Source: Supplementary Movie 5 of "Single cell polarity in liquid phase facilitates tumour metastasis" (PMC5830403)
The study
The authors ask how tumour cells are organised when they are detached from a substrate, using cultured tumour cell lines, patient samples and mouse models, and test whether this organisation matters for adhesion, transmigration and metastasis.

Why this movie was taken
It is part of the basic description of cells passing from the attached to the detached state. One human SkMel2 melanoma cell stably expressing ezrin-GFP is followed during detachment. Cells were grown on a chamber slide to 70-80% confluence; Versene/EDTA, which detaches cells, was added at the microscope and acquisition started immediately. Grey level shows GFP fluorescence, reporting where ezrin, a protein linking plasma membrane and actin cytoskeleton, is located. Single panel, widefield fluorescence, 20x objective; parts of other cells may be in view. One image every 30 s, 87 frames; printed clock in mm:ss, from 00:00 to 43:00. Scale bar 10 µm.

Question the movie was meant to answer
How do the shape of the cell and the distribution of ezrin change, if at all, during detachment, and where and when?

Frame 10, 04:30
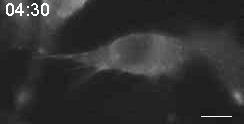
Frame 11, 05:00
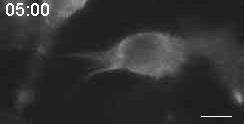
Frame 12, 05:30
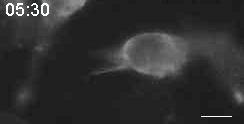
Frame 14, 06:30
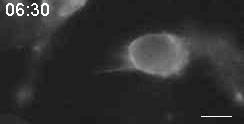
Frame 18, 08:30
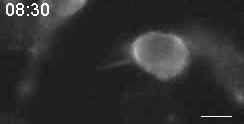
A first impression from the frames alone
The ezrin cap intensifies several minutes after the fast retraction, in a brief separate step. Frames: the taper collapses by 04:30 and that edge has mostly stopped moving by 06:30. The arc there is then only one part of a nearly complete ezrin rim. It shortens and nearly doubles in signal between 08:30 and 09:30, while the outline changes little. Inference: if collapse simply packed membrane and ezrin there, enrichment should follow the retraction itself. The lag suggests a second process, such as cortical flow, local PIP2 or phosphorylation crossing a threshold, or delayed folding of retrieved membrane. Known: ezrin opens and binds the cortex when PIP2 and phosphorylation favour it. Turning of the body could mimic part of the gain. The pole itself is the expected subject of the study; the delay is the part worth a second look.

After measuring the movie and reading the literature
Ezrin cap gathers along the edge after retraction
In one melanoma cell (1 of 3 detachment movies) rounding up after losing its grip, a broad, faint ezrin arc on the retracted side shifts about 5 µm along the cell edge and narrows to a bright cap over about four minutes, though in this single-plane movie cell rolling or brightening at a neighbouring spot could look similar.

When this melanoma cell loses its grip it pulls in its left-hand taper within about two minutes. The first reader noticed that the bright ezrin cap appears only later and suggested a second, local process. The order of events holds in this one cell. The edge has done most of its travel by 06:30, while contrast of the brightest point against the body is low at 06:00 (1.33), steepest around 08:00-09:30 and near 2.4 by 12:00. The 'brief near-doubling' does not hold: between 08:30 and 09:30 the peak gains 16%, within a ramp lasting until about 12 min.

The decisive tests, volume imaging and membrane or actin markers, cannot be made with this movie. What it shows is a change of place and width. The bright material is first a broad arc low on the retracted side. From 06:30 to 10:30 it shifts about 5 µm up the cell edge and becomes half as wide. The upper rim gains roughly what the lower rim loses, and the left-rim sum stays flat within about 2%, where an artificial in-place cap adds about 6%. That favours rearrangement over recruitment from the cytoplasm, but not firmly. The rim strip also shrinks, so signal per pixel rises 6%. A faint peak lay at the final angle at 05:30 and then faded, and the track has one hop, so fading at one site and brightening beside it could look alike.

The cause is untested. Simple turning in the image plane fails, because the upper-right arc shifts about half as far and the interior bright side shifts the other way. Rolling out of plane remains a serious rival, since the nuclear shadow shifts in the same minutes. Contractile gathering is my preferred reading, at about 45%. Phosphorylated myosin light chain at the pole, and less polarity with blebbistatin, are compatible but were not tested at this moment.

The lag was seen in 1 of 3 detachment movies. In Movie 7 ezrin brightens on the retracting tip and plateaus as the edge stops. Movie 8 starts with a preformed band, and its later tightening is not a clean repeat.

The paper describes the pole as coming from a retracting protrusion and prints this cell without a spot at 5 minutes and with one at 10, but does not analyse the interval. Work on detaching HeLa cells reports cortical remodelling and ERM activation, and flow-driven caps are known for polarity proteins in fly neuroblasts (abstract openings). What is left as new is small: the order and path of cap formation in one cell.

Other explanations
1. Out-of-plane roll or lift brings an off-plane cap into profile (about 30%). For: nuclear shadow x offset -1.6 to -5.8 px (frames 16-22), interior bright side shifts 37°, opposite rim 1.14 to 1.49 to 1.21. Against: mostly gradual track on the contour, stable left-rim sum, landmarks shift by different angles and in opposite senses. Not testable without volumes.
2. Local recruitment at a marked site (PIP2 or phosphorylation threshold, the first reader's class), with fading beside it (about 15%). For: steep contrast rise at 08:00-09:30, peak at 160° already at 05:30, mean per rim pixel +6%, hop in the track. Against: matched loss on the lower rim, flat sum.
3. Packing during retraction only (about 5%). Fits Movie 7; here most contrast appears afterwards.
4. Rounding geometry alone carries the arc (about 5%, probably contributes): aspect ratio 0.59 to 0.72 in frames 14-22.
5. Gain, bleaching, saturation or splicing: rejected.

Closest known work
Nearest opened: PMC5830403 (source): same cell, same pole from a retracting protrusion, spots fusing into one pole in another cell. Left as new: the order and shift along the edge between 6 and 11 min, in one cell.
PMC10165398 (opened, passages; HeLa): detachment triggers ROCK-dependent cortical remodelling and ERM phosphorylation; the passages read describe no polar ezrin cap or its movement.
PMC11378911 (opened, passages; endothelial cells): ERM activation together with retraction, myosin delayed; adherent cells, no cap.
PMC12849310 (opened, passages; detached Dictyostelium): cortical actomyosin flows rearwards, membrane components do not; no ezrin in the passages read.
PMC6524966 and PMC8641948 (not opened, abstract openings): cortical flows gather Par patches into a cap in fly neuroblasts.
PMC3619129 (not opened, abstract opening): ERM in T-cell uropods.

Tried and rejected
Global artefacts over frames 10-25: rejected. Discrete step in raw peak: rejected, a ramp. Rigid in-plane rotation as sole cause: rejected. One rim measurement had segmentation jumps (frames 25-26, 30, 32, cap clipped); discarded and repeated with a convex outline. The first a check frame (frame 12) is also a segmentation jump and is not used. Broad sector integral (140-205°) also flat over frames 12-25. Movies 7 and 8 as replicates of the lag: not supported. Strict 'no net addition of ezrin': withdrawn, because the rim strip shrinks while its sum stays flat.

